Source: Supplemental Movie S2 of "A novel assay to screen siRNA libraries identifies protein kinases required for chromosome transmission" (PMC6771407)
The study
The authors build an imaging assay for human genes that control chromosome transmission. A nonessential human artificial chromosome (HAC) carrying short half-life GFP reporters is placed in human HT1080 fibrosarcoma cells, so that HAC loss can be scored from GFP after siRNA knockdown.

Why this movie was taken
It is part of the basic description of the reporter line. It shows HT1080 cells containing the HAC/dGFP (label in the frames); no siRNA treatment is mentioned for this time-lapse. The HAC encodes two destabilised GFP fusions: one with a CDT1 fragment (designed to mark G1) and one with a geminin fragment (designed to mark S-G2-M). Both are the same green, so colour does not tell them apart. Single panel: confocal GFP fluorescence (green) merged with transmitted light (grey), 20x objective. Stated recording interval 15 min; the printed clock (red) runs from 0 to about 3 days 10 h. Scale bar 50 µm.

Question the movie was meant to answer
How does the green signal in HAC-carrying cells behave over time, as cells grow and pass through the cell cycle and division?

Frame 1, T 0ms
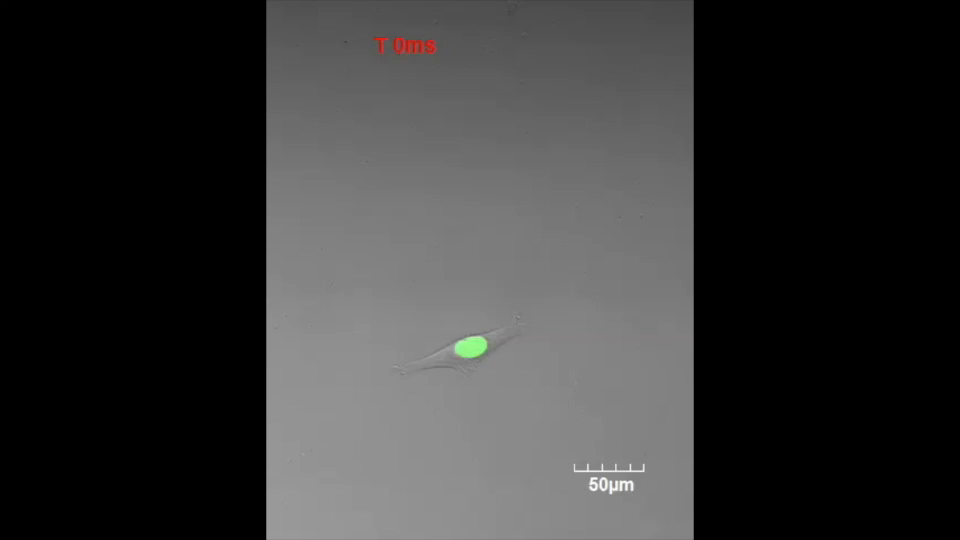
This HT1080 fibrosarcoma cell carries, beside its own chromosomes, a human artificial chromosome (HAC) that it can lose without harm. The HAC is copied in S phase and must be captured by the spindle through its own centromere to reach both daughters. It is also the only source of GFP. Both fusions are unstable: from other work, CDT1 fragments are typically destroyed by SCF-Skp2 once S phase begins, and geminin fragments by APC/C from late mitosis through G1. Together they should cover most of the cycle, perhaps with dips at the handovers, while a cell that loses the HAC should go dark as its remaining protein is degraded. The movie asks how steady that signal is through growth and division in cells with no stated knockdown.

The cell is now in interphase and expressing the reporter strongly, so it very probably holds the HAC. GFP fills a smooth oval nucleus about 23 µm long and is hardly detectable in the cytoplasm, which means the nuclear envelope is intact and the fusions are retained inside. The cell is flattened and stretched to roughly 95 µm, with ruffled, adherent tips typical of a migratory fibrosarcoma cell. Because both fusions share one colour and the nucleus looks near saturation, G1 cannot be separated from S or G2 here.

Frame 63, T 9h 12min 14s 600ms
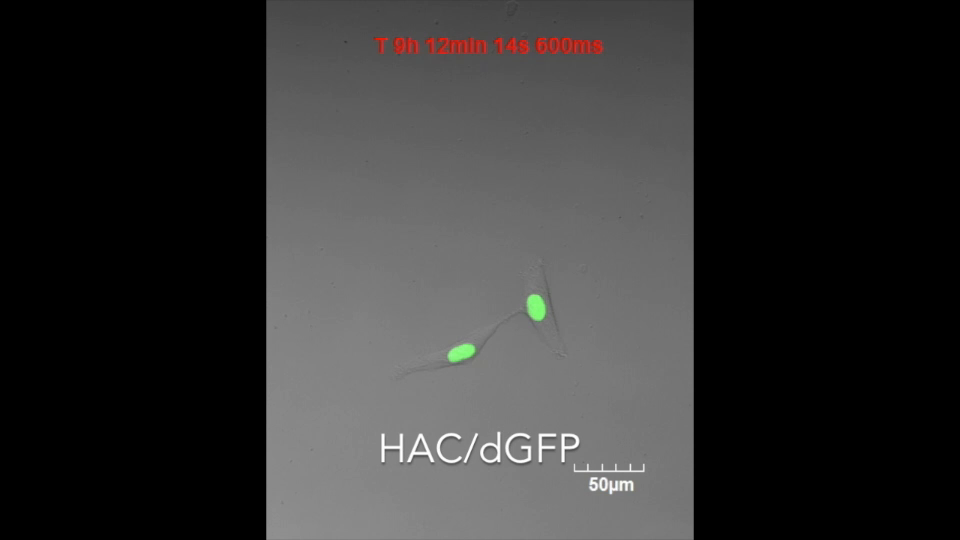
The cell has divided, and both daughters have rebuilt the reporter, so each very probably inherited a HAC. GFP spread through the contracting mother by about 1 h 5 min, which fits nuclear envelope breakdown, and stayed inside the round cell by about 1 h 21 min. It was weaker at the furrow stage near 1 h 54 min and gone from the two respreading daughters by about 2 h 26 min. Division alone would only share the protein out, so a loss within about half an hour fits rapid destruction of the geminin fusion by APC/C at mitotic exit. Bleaching is unlikely, because the signal then returned in both nuclei: a trace by about 3 h 47 min, clear by 4 h 20 min, climbing steadily, and near saturation now.

That return, about 2 h after anaphase, probably reflects new CDT1 fusion made from the HAC in G1. In the paper's companion movie of single-fusion cells, geminin-GFP stayed dark for roughly 5 to 12 h after division, too late to explain it. CDT1-GFP there was already nuclear within about half an hour, so the dark gap here may mean that the HAC makes little CDT1 fusion at first. The first cell can now be placed in late G2, its signal probably mostly the geminin fusion. A newborn HAC-positive cell is therefore briefly dark, and a snapshot then could mimic HAC loss. The sisters have flattened and migrated apart, still touching through a thin process.

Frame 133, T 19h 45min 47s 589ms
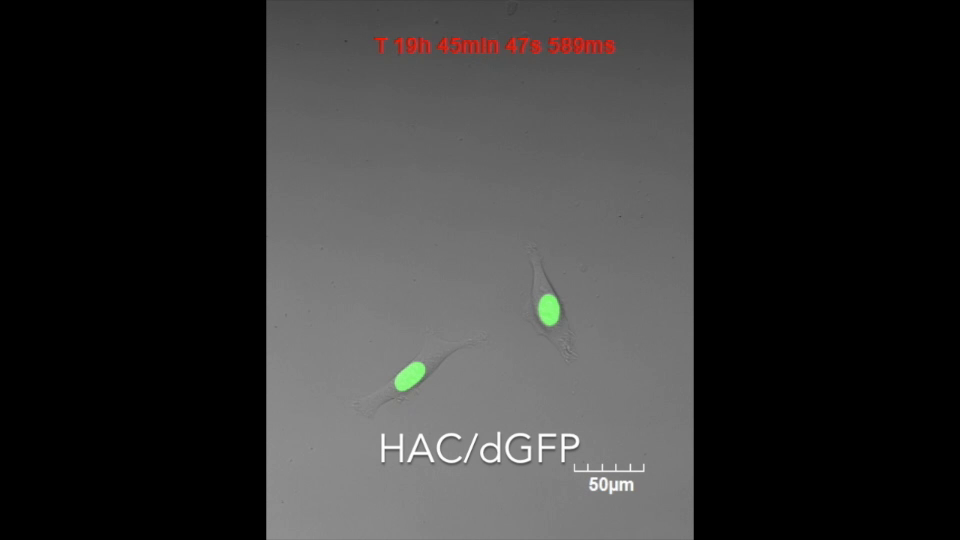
Both sisters have probably passed from G1 into S phase, and their reporter shows the handover. GFP fell in both nuclei by about 11 h 6 min, roughly eight hours after the dark newborn stage. It was rising again by about 12 h 43 min and near saturation by about 14 h 21 min, where it has stayed. This dip fits destruction of the CDT1 fusion at S-phase entry before the geminin fusion has built up, supporting the earlier reading that the first rise was CDT1. Focus drift could also dim both cells together, but the gradual recovery makes it less likely. The near-synchrony suggests the sisters still share cycle timing.

The dip is shallower than the one after mitosis, so these HAC-positive cells never looked GFP-negative here. Both nuclei have since enlarged to about 23–26 µm long, like the mother's before division, consistent with progress through S toward G2. The sisters touched again briefly near 16 h and have now separated.

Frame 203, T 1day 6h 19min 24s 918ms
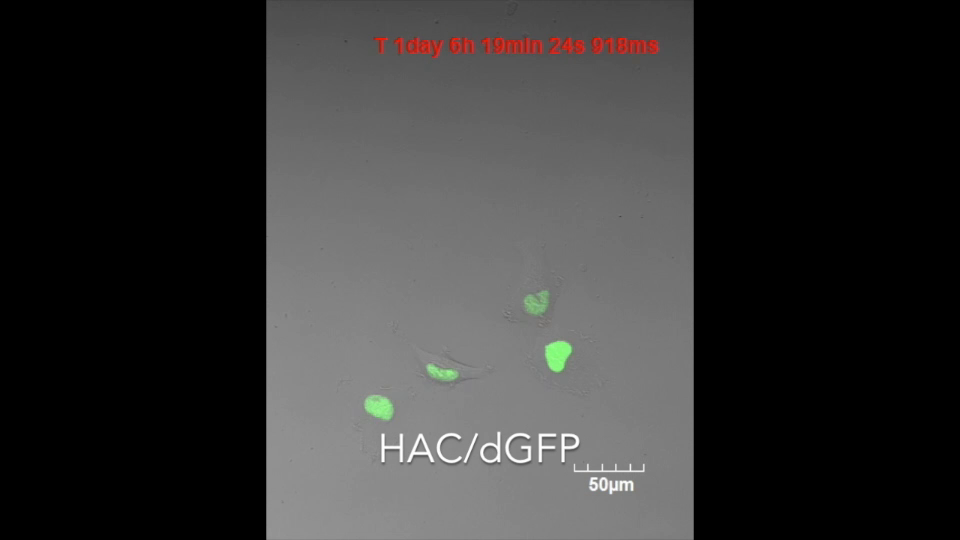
Both sisters have divided, giving four granddaughters, and the dark newborn stage has repeated each time. One sister had divided by about 21 h 7 min, and its two respreading daughters had no detectable GFP by 21 h 23 min. The other was still in interphase then and was caught in cytokinesis at about 23 h 17 min, so the near-synchrony noted earlier has slipped. In that rounded pair only faint, diffuse GFP remains, which fits APC/C having destroyed most of the geminin fusion before the daughters separated. From furrow to furrow, this lineage's cycle was roughly 19 to 21 h.

GFP returned in all four nuclei about 2 to 2.5 h after division, probably as new CDT1 fusion in G1, but unevenly. In the first pair, one daughter reached near saturation by about 28 h 26 min. Its sister reached only a moderate level by about 28 h, then lost nearly half of that by 30 h, where it now sits. That fall came about 8 to 9 h after birth, close to when the previous generation dipped, so destruction of the CDT1 fusion at S-phase entry is the most likely cause. Uneven HAC inheritance, variable expression or focus remain possible; permanent darkening would favour HAC loss.

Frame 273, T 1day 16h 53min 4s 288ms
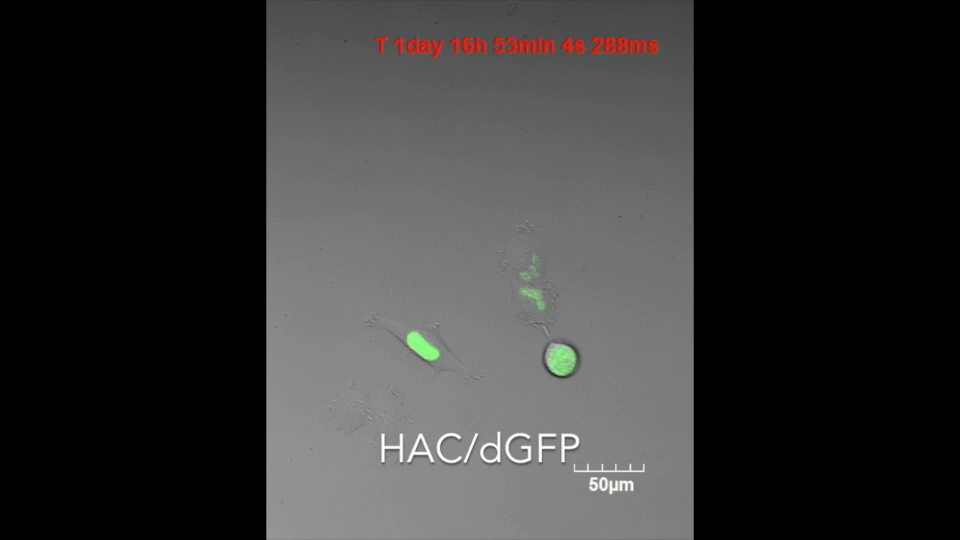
The four granddaughters are reaching their next mitoses one by one, each switching the reporter off as it divides. Before that, the first pair passed through dips that fit the G1/S handover. The weaker daughter climbed out of its low from about 31 h and was near saturation by about 35 h, so it had probably not lost the HAC. Its bright sister fell by about half at 31 h 25 min, some 10 h after birth, and recovered by about 33 h 20 min. The sisters dipped one after the other, which makes a focus change of the whole field unlikely.

The weaker daughter had divided by about 39 h into two cells. Both now show faint GFP, so each probably inherited a HAC, though their nuclei look irregular and lobed. Its sister's nucleus became strongly lobed from about 31 h, during its dip, and its signal later fluctuated. That cell has now rounded up and GFP spreads through most of it, fitting mitosis after nuclear envelope breakdown. The cause of the nuclear deformation is unclear. It appeared in interphase, so missegregation at that moment cannot explain its onset; imaging stress or a weakened envelope are possibilities.

In the other pair, one cell was cleaving by about 40 h 21 min and has left two still-dark newborns, too early to score for HAC loss, while its sister remains brightly labelled in interphase. Sister timing has therefore diverged further.

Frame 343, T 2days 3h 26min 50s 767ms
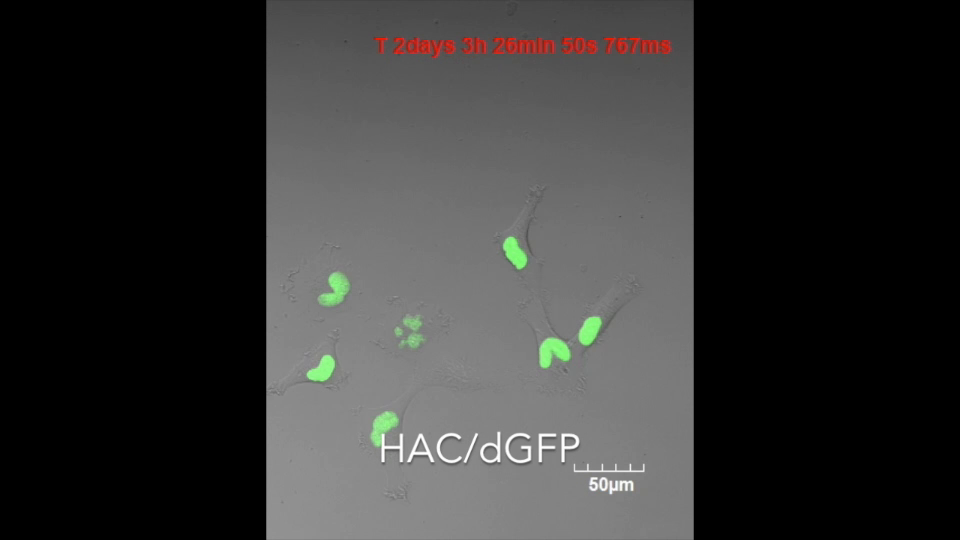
The population has reached eight cells, and one is now the best candidate so far for HAC loss. The rounded cell had divided into two dark daughters by about 41 h 40 min. Both regained faint GFP by about 44 h 24 min, but then diverged: one climbed to near saturation, while its sister stayed dim. That dim level held from about 45 h until 49 h, weakened slightly, then disappeared within about 16 min near 49 h 50 min. The cell's flat, stretched body has shown no detectable GFP since. Inherited mRNA running out without a HAC could explain a weak signal that fails, but the loss was abrupt and came about 8 h after birth. A G1/S handover or movement of a thin nucleus out of focus therefore fit at least as well; recovery would argue against loss.

The last interphase granddaughter also divided, dark by cytokinesis at about 42 h 30 min. One daughter is well labelled. The other has a nucleus split into several lobes or micronuclei, probably from faulty segregation or nuclear reassembly. Its GFP flickers between undetectable and moderate from one time point to the next, too fast for protein turnover, so focus or cell height probably sets it. The lower newborn pair and the earlier lobed pair all became strongly GFP-positive, so they very probably inherited HACs.

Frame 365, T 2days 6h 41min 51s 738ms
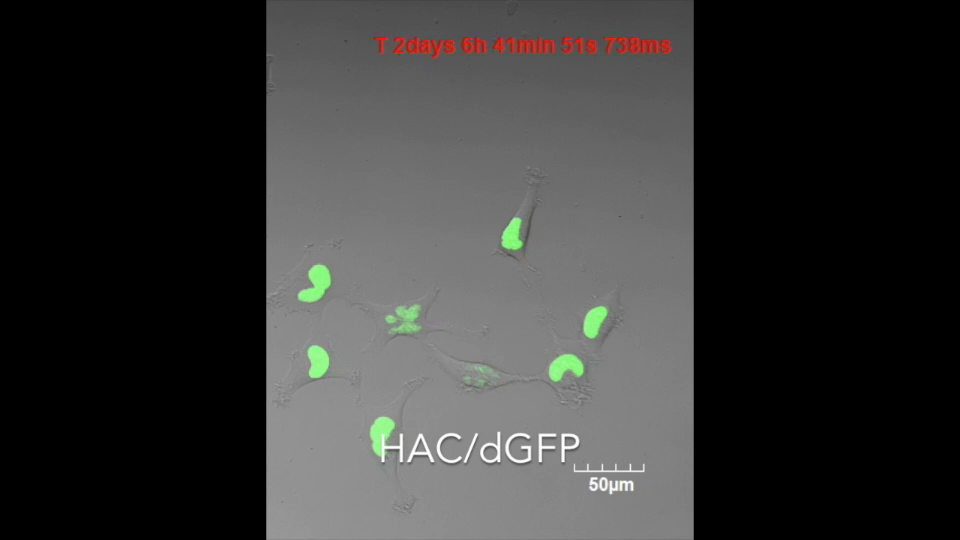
The suspected HAC-loss cell is making or retaining GFP again, so the loss reading is now much weaker. It was still dark at about 52 h 32 min. From about 53 h, roughly 11 h after birth, faint signal returned, and it is now clearest in several separate patches. Inherited mRNA is unlikely to explain such a late return, so the cell probably still holds the HAC. The dark spell may have been an early, prolonged G1/S handover, made deeper by weak expression or poor retention in a fragmented nucleus. The cell also drew in from a flat sheet to a spindle shape, which may have brought the nucleus into focus.

Its multilobed neighbour dimmed and brightened repeatedly within about half an hour. That is probably too fast for protein turnover and recovery, so its earlier "recovery" may also have been focus.

The other six cells stayed strongly GFP-positive, two brightening to near saturation, and none divided.

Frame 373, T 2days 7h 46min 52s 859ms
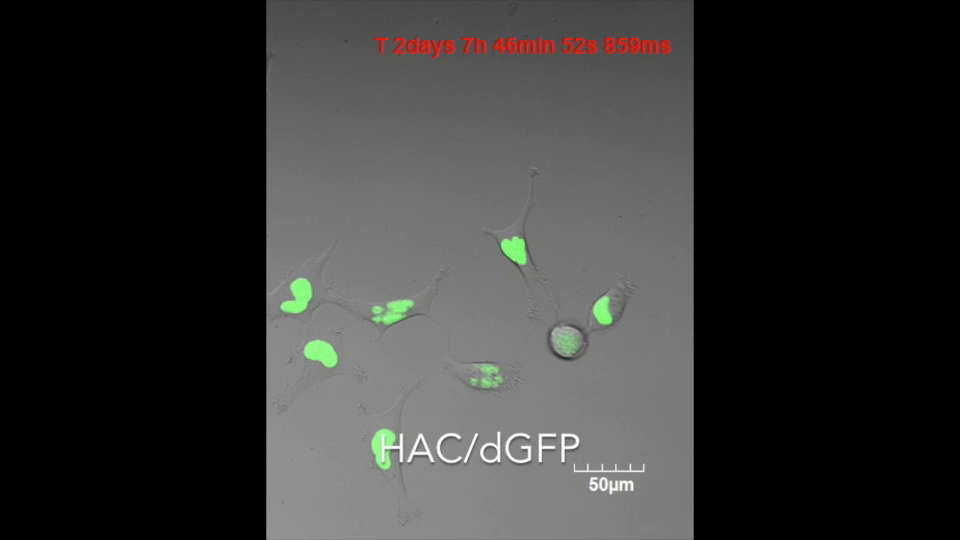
The first of the eight cells has entered mitosis, and the suspected HAC-loss cell continues to recover. The dividing cell had a bright, C-shaped nucleus at about 54 h 42 min. By about 55 h 14 min it was a sphere with weaker GFP spread through most of it. Nuclear envelope breakdown probably released the fusion, diluting it into a larger volume, and rounding may also have moved it out of focus. The signal then faded slightly while the cell stayed round, without a cleavage furrow. APC/C may have begun destroying the geminin fusion, but the change is too small to be sure.

The former loss candidate has brightened steadily, with GFP now in about five distinct bodies. This further supports HAC retention in a fragmented nucleus, whose pieces probably have enough intact envelope to import and hold the protein. Its multilobed neighbour dimmed, then approached saturation within half an hour, again more like a focus change than turnover. The other five cells remain strongly labelled in interphase.

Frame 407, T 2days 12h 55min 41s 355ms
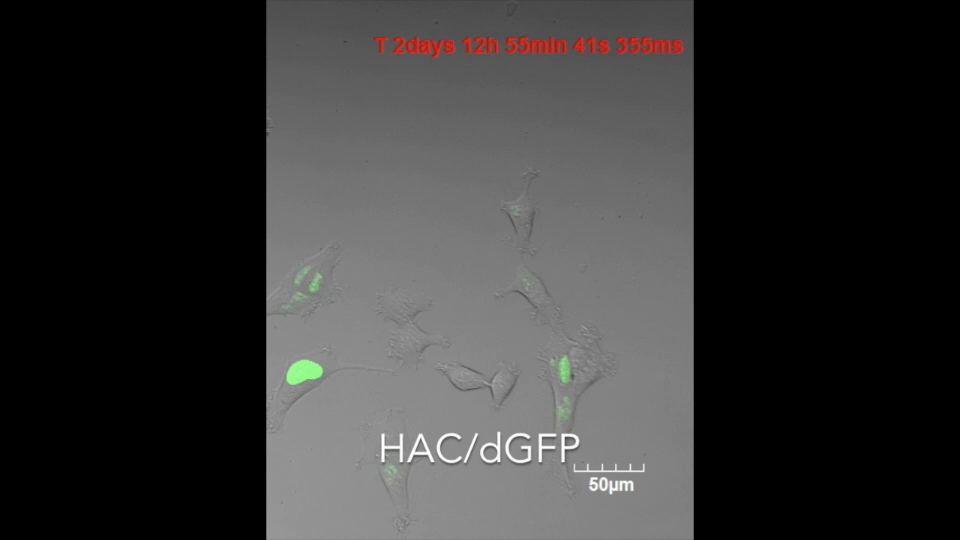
Seven of the eight cells have now passed through mitosis, and the wave of APC/C destruction has left most of the population dark or faint; this is not mass HAC loss. Cells kept GFP as they rounded, as at about 56 h 52 min, but it was gone or nearly gone by cytokinesis, probably mainly through destruction of the geminin fusion. Nuclear signal is already returning in progeny of the earlier divisions, from about 2.5 h after birth, which fits early-G1 CDT1 reporter synthesis. The latest newborns are still dark, too early to score. One cell remains in interphase, near saturation.

The former loss candidate behaved differently. Its GFP vanished at about 56 h 36 min, came back weakly within half an hour, then was lost again by 58 h 30 min, before the cell had fully rounded. The brief gap was probably focus. Dilution of an already weak pool at envelope breakdown could explain the second loss. The cell then stayed round and dark for nearly 2 h, with a chromosome plate visible, and divided by about 60 h 40 min, some 19 h after birth. The other cells divided within about an hour of rounding, so its spindle checkpoint was probably satisfied late, perhaps because chromosomes from its fragmented nucleus were slow to align. Its HAC status is uncertain; its daughters are the test.

The first cell to divide here cleaved into two clearly separate daughters by about 56 h 3 min. They respread side by side, so the two labelled bodies now in one outline are probably overlapping sisters. The right-hand neighbour's newborns have settled on top of them.

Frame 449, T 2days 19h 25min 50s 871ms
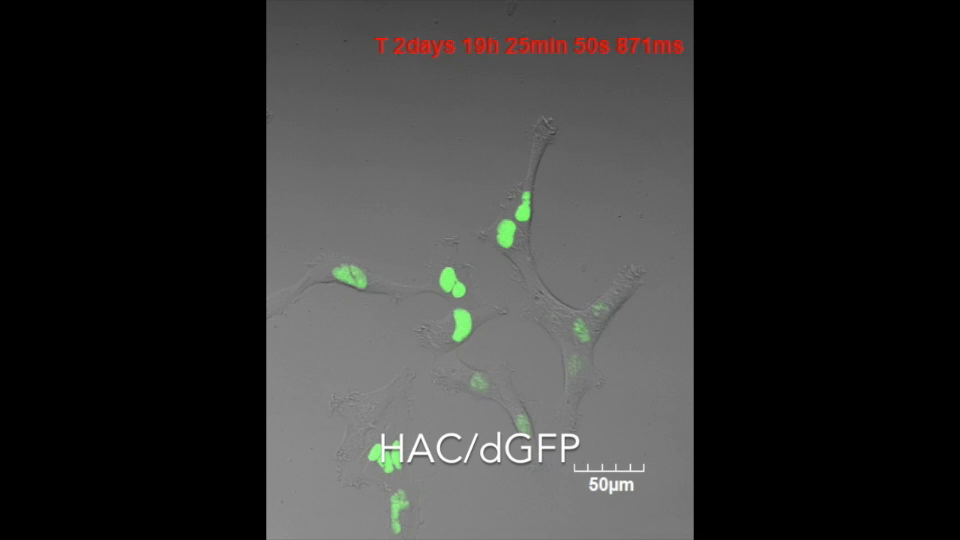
The new generation is rebuilding its reporter, so the dark phase after mitosis was again temporary. The multilobed cell's daughters were faint by about 62 h, under 2 h after division, and are near saturation now. The former loss candidate's daughters stayed dark until about 65 h 50 min, roughly 5 h after division, and are still weak. Both express GFP, so the candidate very probably kept its HAC and passed it to both cells. Their late return also argues against carried-over mRNA, which should decay with time. A line that was weak in the mother and is slow in both daughters may simply express the HAC poorly.

The last interphase cell rounded by about 65 h 16 min with GFP spread through it, and lost it within about 16 min as it divided near 66 h 5 min. Two dark daughters then flattened, fitting APC/C destruction of the geminin fusion at anaphase. It was about 26 h old, so cycle lengths now vary widely.

Many nuclei are split or lobed, yet still bright, so their pieces retain the fusions. The branched group beside the slow pair contains two overlapping families. The older pair's nuclei were moderately bright until about 62 h, almost vanished by 62 h 17 min, and partly returned by 62 h 50 min. So short a gap, as the cells flattened together, favours focus over turnover; the group has stayed dim since. At the left edge, the sister of the cell with the folded, C-shaped nucleus migrated out of view by about 64 h 30 min, still attached to it by a process.

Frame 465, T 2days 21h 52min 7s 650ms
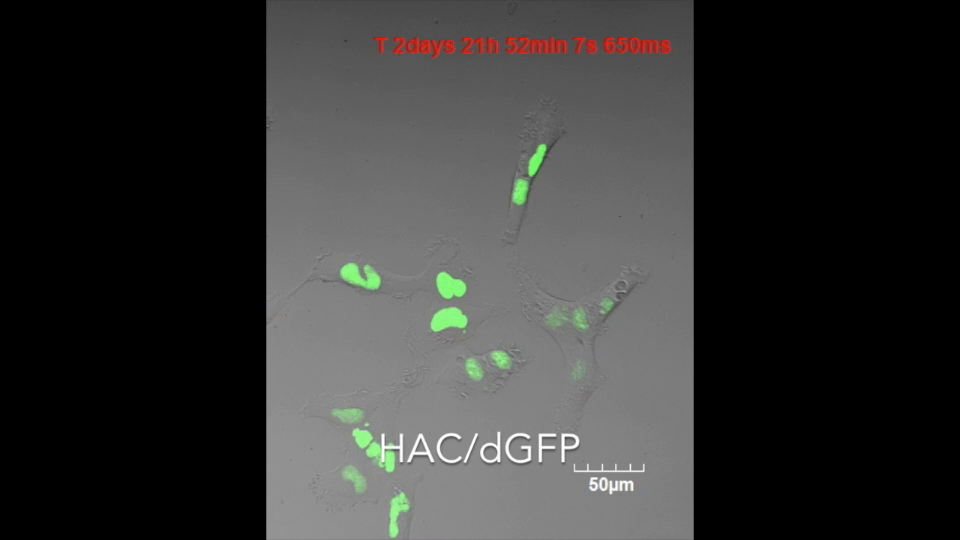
The last cell of the previous generation has now produced two HAC-expressing daughters. Their flattened bodies, beside the bright multilobed cell, were dark at first, then gained one faint nucleus by about 67 h 42 min and a second, in pieces, by about 68 h. Both have brightened steadily since. A return just under 2 h after division matches earlier births and fits early-G1 synthesis of the CDT1 fusion, so both daughters probably inherited the HAC.

The slow pair has also brightened moderately while drawing closer together, further supporting HAC retention. The cell with the C-shaped nucleus, on the far side of the central pair, has climbed from a shallow trough about nine hours after its birth to near saturation. That fits geminin-fusion build-up after S-phase entry.

In the branched group, a nuclear body appeared, brightened by about 69 h, then faded. That is probably focus or movement, though turnover at G1/S is possible. The bright pair has released its connection with this group and migrated away, showing the cells remain motile despite their misshapen nuclei.

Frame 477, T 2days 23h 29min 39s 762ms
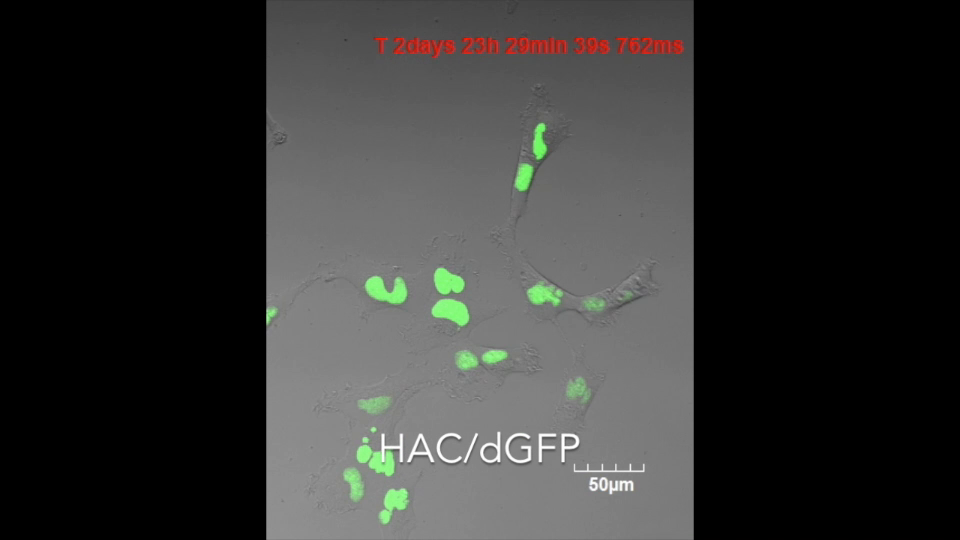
The branched group is resolving into separate cells, and at least one that looked weak clearly carries plenty of reporter. Its lower member has drawn out and lost the process joining it to the others. That cell's lobed nucleus, almost undetectable at about 70 h 25 min, is now moderately labelled, so it very probably holds the HAC. The lobed nucleus nearest the bright pair brightened by about 70 h 41 min, faded within 16 min, then approached saturation. So brief a dip favours focus or cell-height change over G1/S turnover, although fresh synthesis may add to the net rise. The remaining nuclear bodies there stay dim.

The slow pair has brightened further, consistent with continued synthesis from inherited HACs. The central cells remain near saturation, and no cell divided.

The bright pair has extended its tail back to the branched group, so the lost contact was temporary. A bright nucleus has re-entered at the left edge, at the end of the long process leading from the cell with the C-shaped nucleus. It is probably that cell's sister, which left by the same route about six hours ago, so it too kept expressing from its HAC.

